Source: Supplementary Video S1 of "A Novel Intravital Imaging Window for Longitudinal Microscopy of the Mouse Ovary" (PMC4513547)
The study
The authors build a titanium window, stitched into the skin on the right dorso-lateral side of a living mouse, so that the ovary can be imaged repeatedly by stereomicroscopy and two-photon microscopy.

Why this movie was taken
It belongs to the description of the device and concerns motion during imaging. It shows one of the prototypes of the window on a mouse, in a single greyscale view, apparently a low-magnification reflected-light view; no fluorescent marker is mentioned for it. The ring has eyelets for silk stitches. The ovary, brought out of the abdomen, is attached to tissue-supporting petals within the ring. External holders grip the window, which is pulled up slightly from the body. The paper's general protocol uses isoflurane anaesthesia during imaging. Mouse strain, sex-cycle stage, frame interval, total duration and scale are not given for this movie.

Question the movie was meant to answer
As the animal breathes, how much, if at all, do the ovary, the window and the surrounding body each move?

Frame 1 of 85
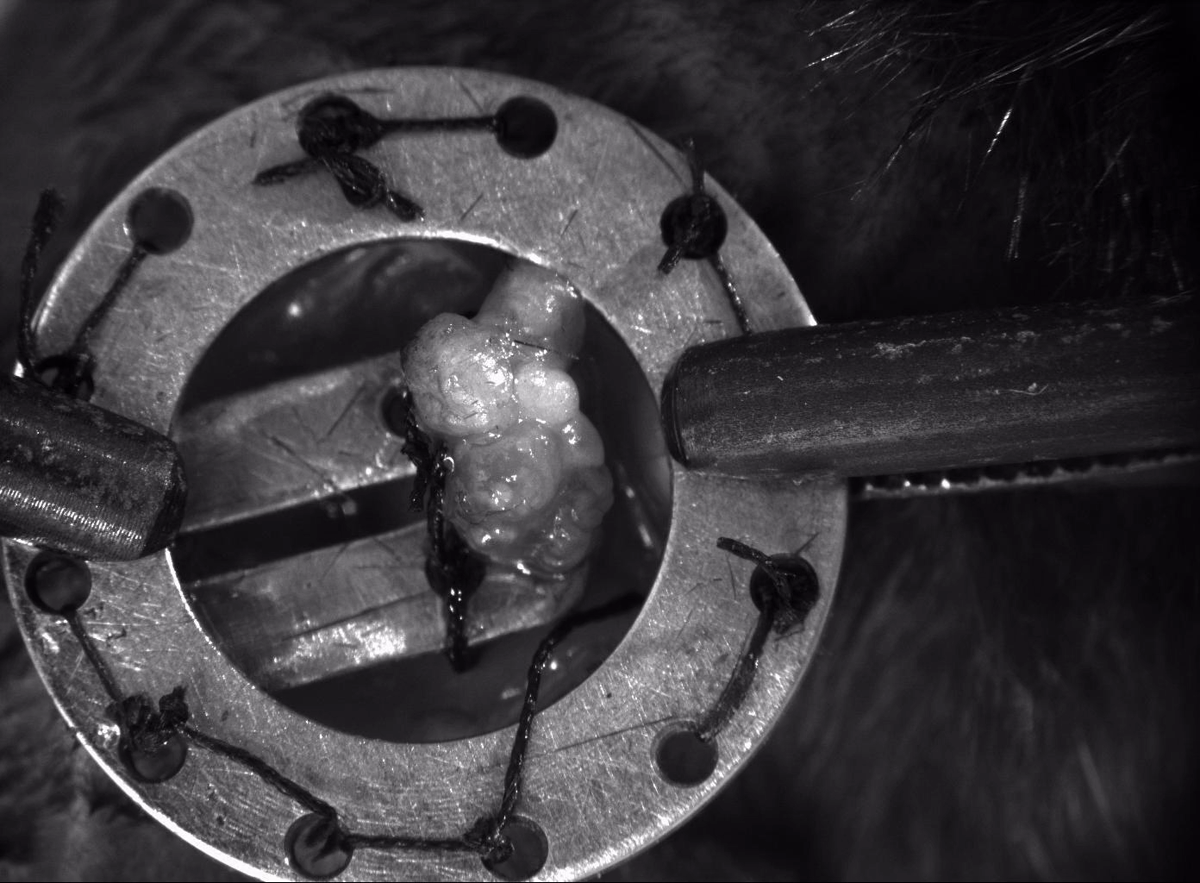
The mouse's right ovary has been brought out through the flank with its blood supply presumably intact, and it now rests on metal petals inside a ring stitched into the skin. In the body, the ovary hangs near the lower pole of the kidney from its ligament and vascular pedicle. With each breath the diaphragm contracts and descends, pressing the viscera back and pushing the flank outward, so an ovary left in place is carried along. Isoflurane, if used here as in the general protocol, depresses the respiratory drive but leaves the animal breathing on its own. The test is whether that motion still reaches the ovary through its pedicle and the stitched skin once rigid holders grip the ring and lift it slightly away from the body.

The exposed tissue is moist and lobulated, tied down by suture beside the petals. Its rounded domes fit large follicles or corpora lutea bulging at the ovarian surface, although the coiled oviduct and fat may form some of the lobes; reflected light cannot separate them. Darker, wet tissue lies deeper in the opening, still continuous with the body. A single frame cannot give the breathing phase, and the soft fur around the ring may simply be out of focus, so this is the reference position for judging ovary, ring and flank.

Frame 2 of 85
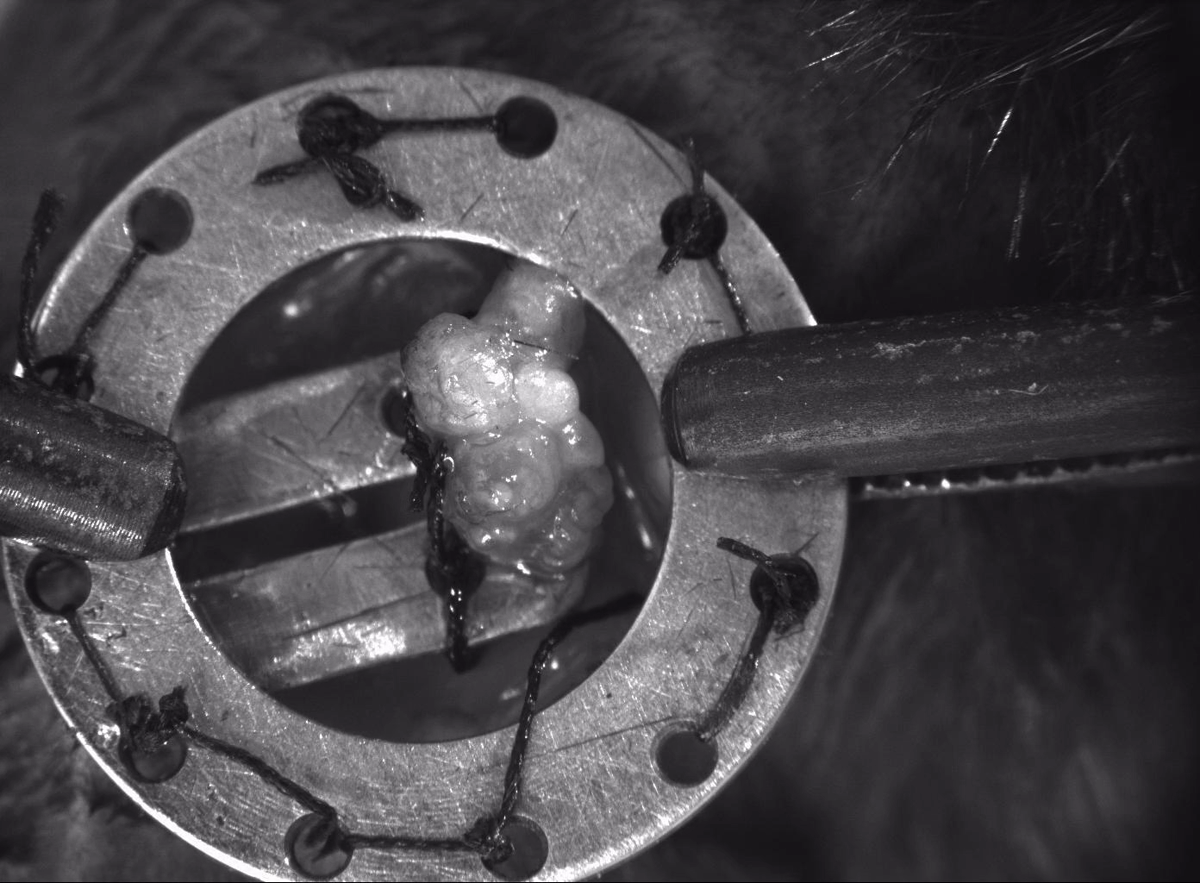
The body wall is probably partway through a breath, while the exteriorised ovary stays where it was. The flank fur beyond the ring, on the side below the longer holder, loses its sharp streaks and blurs, whereas the ring, stitches and ovary remain sharp. The whole view also brightens in this step, which is an exposure change, but that would not soften the fur alone; the skin has probably moved partly out of the plane of focus. Two frames cannot say whether this is inspiration or expiration.

The wet tissue deeper in the opening moves too: its bright glint slides slightly away from the ovary, so the push on the flank may also reach the tissue under the window. The ovarian lobes keep their shape and position against the petal suture, with no visible stretch where the tissue continues under the ring. Slack in the lifted skin and the pedicle probably absorbs the motion before it reaches the ovary.

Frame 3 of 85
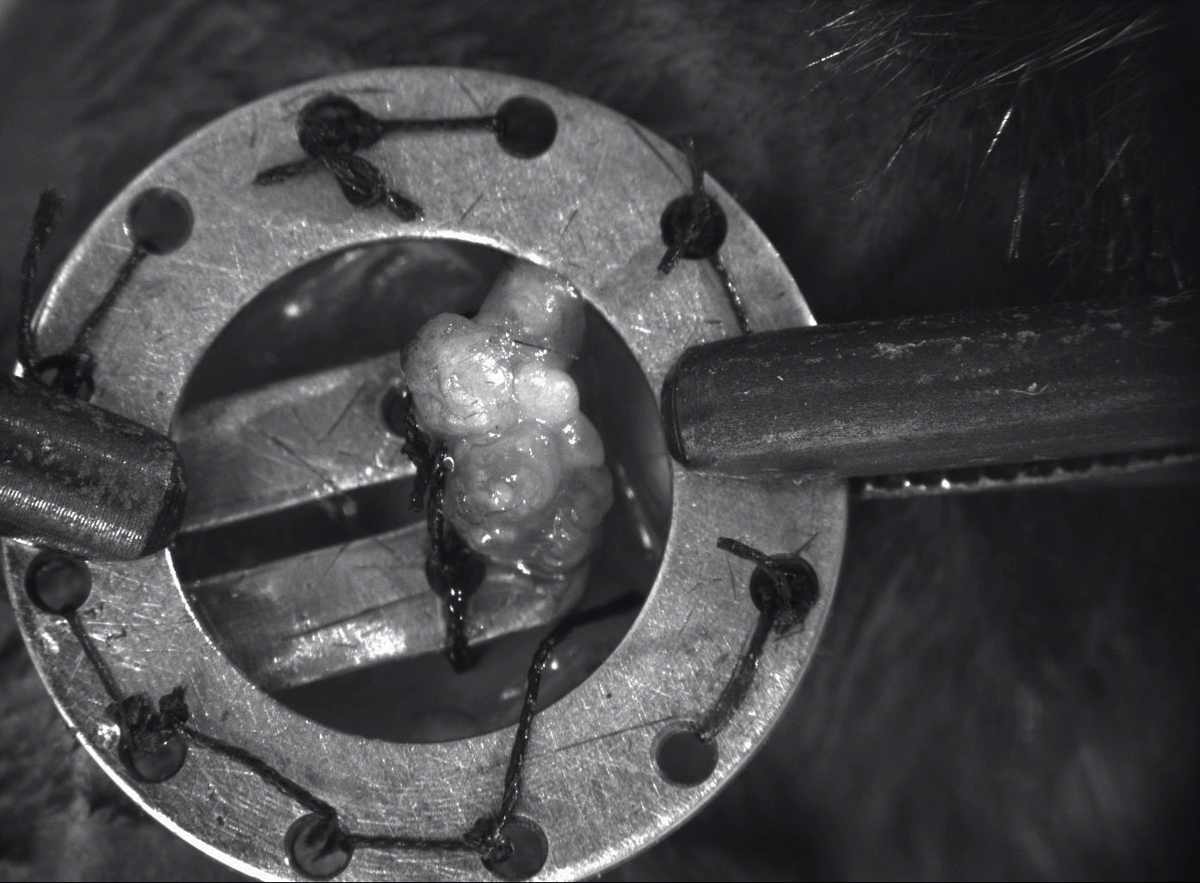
The body wall is probably still held in its displaced position, so this pair adds little to the test of the mount. The flank fur stays as soft and blurred as it was one frame earlier, which means that the displaced state has now lasted two frames; the deep glint has only begun to slip back toward the ovary.

Mice under isoflurane typically take short, quick inspirations separated by longer pauses at end-expiration, but with no frame interval given, these two frames cannot be assigned to either phase. The ovarian lobes keep their outlines, their fit against one another and their place beside the petal suture, and the tissue running under the ring edge is neither stretched nor slackened. Because the flank itself was nearly still, that stability says nothing yet about how well the mount isolates the ovary.

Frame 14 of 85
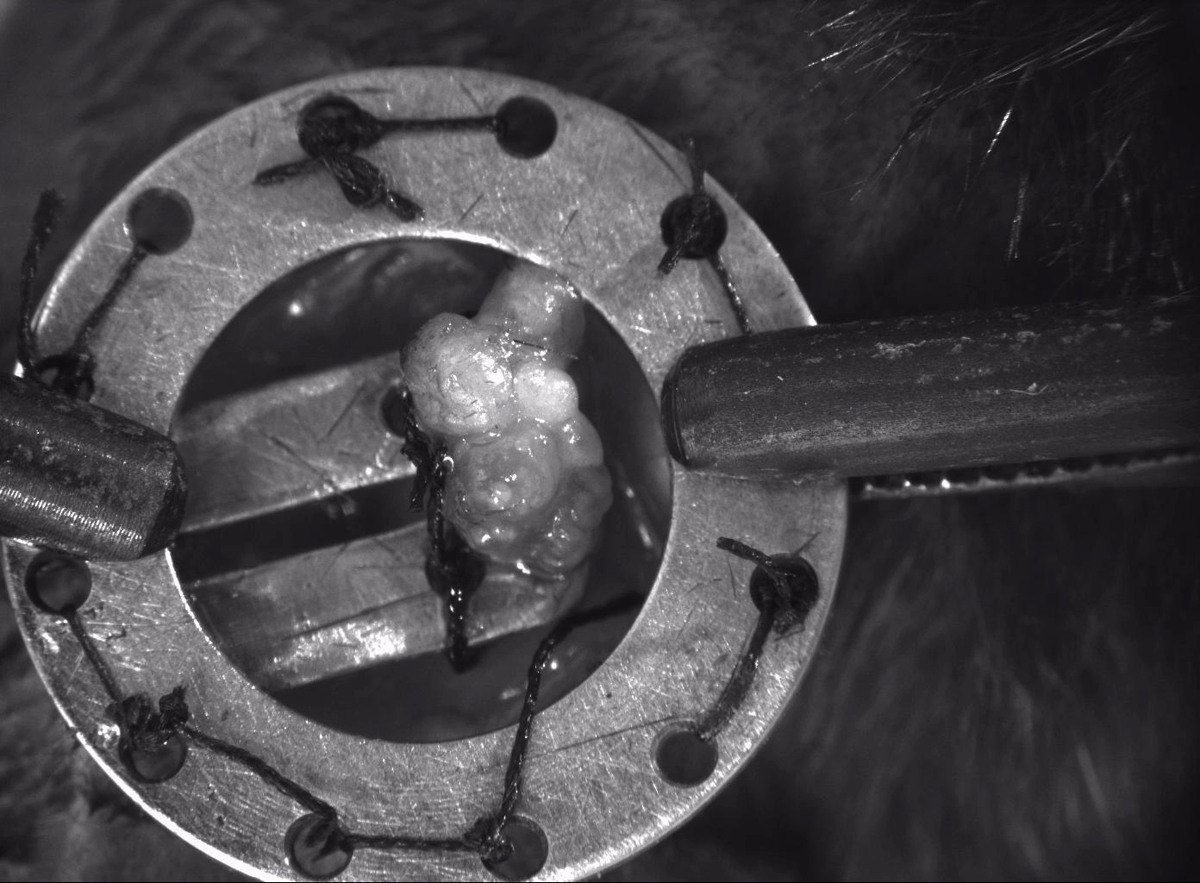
The mouse has probably taken several breaths in this interval and is back at rest, while the ovary has begun a slow movement of its own. The flank fur below the longer holder sharpens and blurs about four times before ending streaked, so no long respiratory pause lies here. Each displaced phase lasts one or two frames, with a rest frame or two between, and the glint on the deep wet tissue slides away from the ovary and back with the fur. The shared rhythm fits the diaphragm pushing on viscera and flank together.

The ovary does not follow these quick swings. Instead its lobes creep steadily toward the suture and petals, and the outer, untied edge moves in by nearly half a percent of the ovarian width while the ring stays fixed. Smooth-muscle tone in the ovary or its attached oviduct, settling on the suture, or surface drying could each do this; the steady inward drift does not yet separate them.

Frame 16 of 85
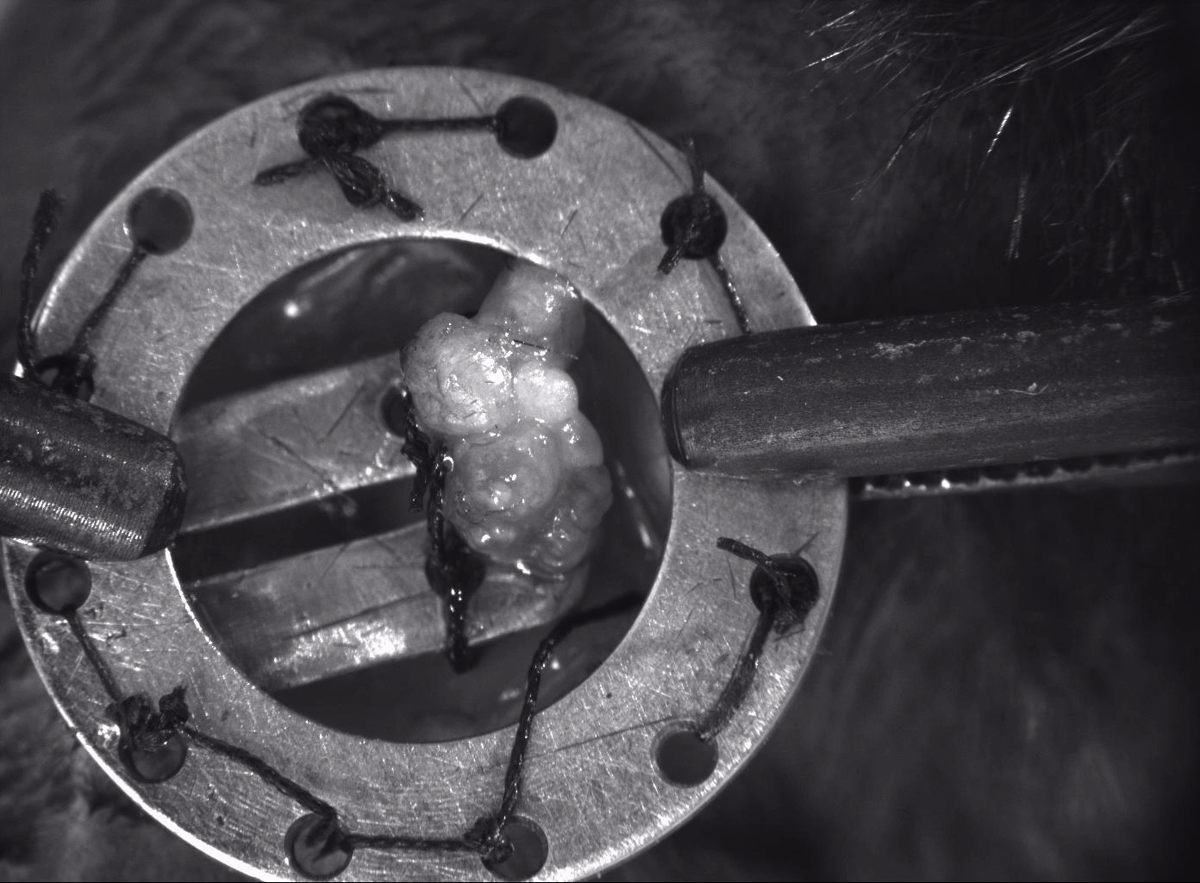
The body wall has probably begun another breath, and the deeper tissue moves with it while the ovary does not. Over two frames the flank fur below the longer holder progressively loses its streaks and returns to the blurred look it had in the earlier displaced phases. The diaphragm is probably descending and pushing the viscera against the flank, although reflected light does not show that directly.

The glint on the wet tissue beneath the window slides away from the ovary across both steps, as it did in the earlier displaced phases, so tissue below the window is moving with the breath and not merely flickering. The ovarian lobes and the ring show no matching shift; the slow creep of the lobes toward the suture continues, but too little in two frames to see. The pedicle and skin probably yield while the held ring and petals do not; movement of the ovary toward or away from the lens remains untested.

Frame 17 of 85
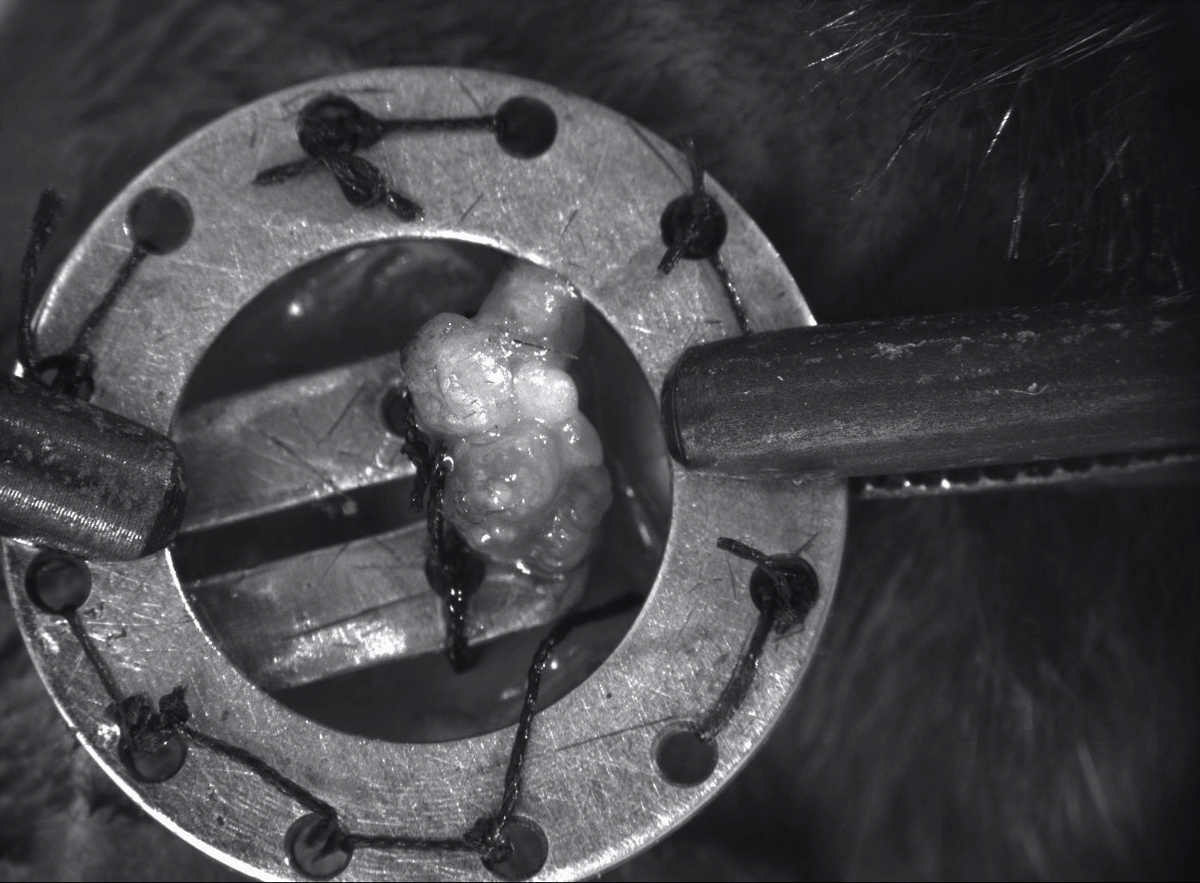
The body wall has probably completed this breath and returned to its end-expiratory position. The flank fur below the longer holder, blurred one frame ago, has its streaks back. Displaced phases have so far lasted one or two frames and come every two or three frames, so the rest phases between them are also only one or two frames long; a slow rhythm with long pauses is not what the flank shows at this sampling. As the diaphragm relaxes, elastic recoil of the lungs and chest wall would draw the viscera forward and let the flank fall back.

Inside the ring, the glint on the deep wet tissue slides back toward the ovary with the flank, while others barely shift, so the underlying surface tilts or slides unevenly. The ovarian lobes, suture and ring hold their positions through this quick return, so the mount isolates the ovary from flank motion in both directions, at least within the image plane.

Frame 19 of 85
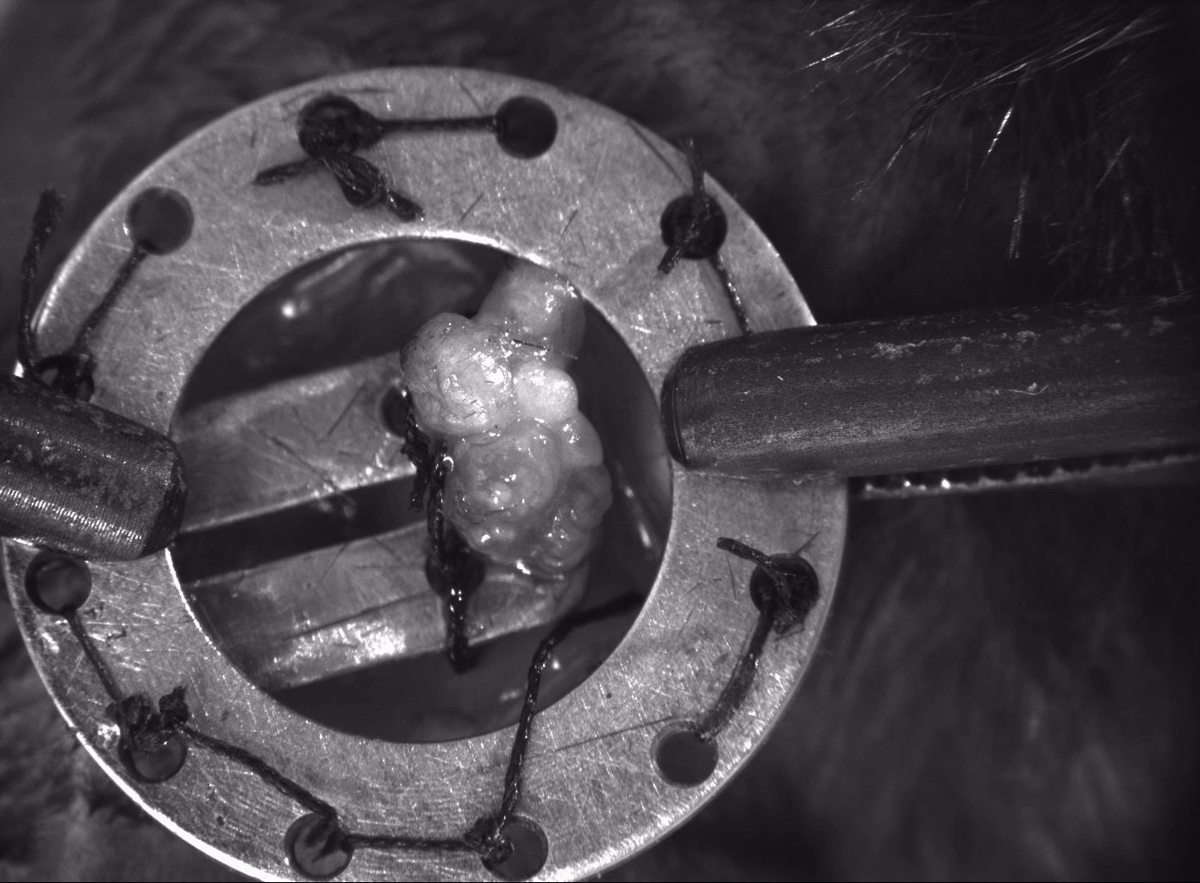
The body wall has moved again, probably with a larger or better-caught breath, and the ovary still does not follow. The flank fur below the longer holder stays fairly streaked for one frame, then blurs and slides sideways by about a twentieth of the ovary's width, the largest displacement so far. It comes three frames after the last one, in keeping with the earlier spacing of two or three frames. Because each breath is sampled only about once, its apparent size depends on where in the cycle the frame falls, so a bigger displacement need not mean a deeper breath.

The deep tissue shifts with the flank: the glint near the far edge of the opening slides away from the ovary, and the reflection in the slot between the petals changes from one spot to two. That fits viscera or body wall being pushed beneath the window. The ovarian lobes, petal suture and ring stay aligned, so the petals probably carry the ovary while looser tissue below absorbs the motion.

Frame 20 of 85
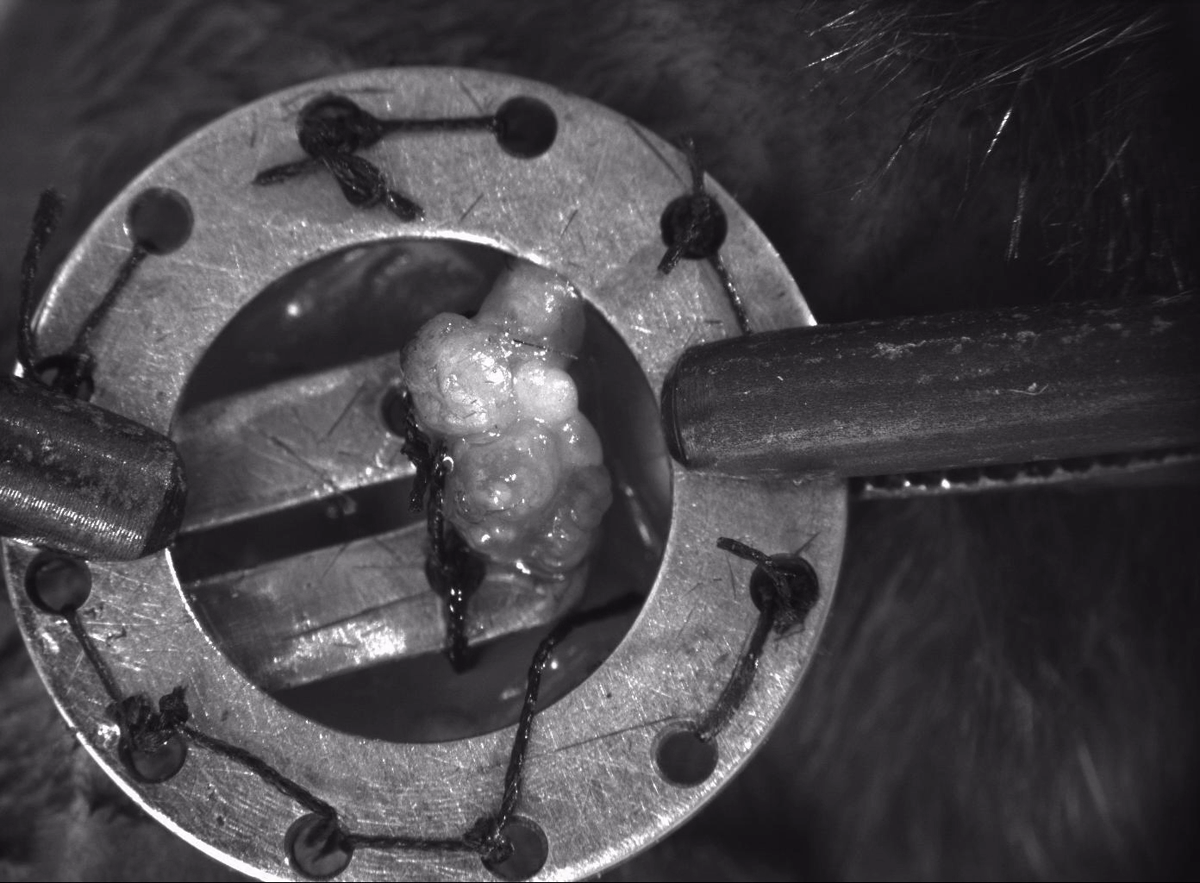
The body wall has probably fallen back to its resting position, and the tissue under the window has moved with it while the ovary has not. The flank fur below the longer holder, blurred and displaced one frame ago, has regained its streaks, so this displaced phase was caught in a single frame. A return this abrupt fits elastic recoil after a short inspiration, but it also means the frames barely resolve each breath, so its depth and timing cannot be read from them.

Beside the ovary, the glint on the deep wet tissue slides slightly toward it, and the pale streaks near the ring edge change shape, so that surface probably shifts or tilts as the viscera settle. The glint on the ovary's other side hardly moves, so the deep motion is uneven. The ovarian lobes keep their outlines and surface highlights, which suggests little tilt, though it does not exclude movement toward the lens.

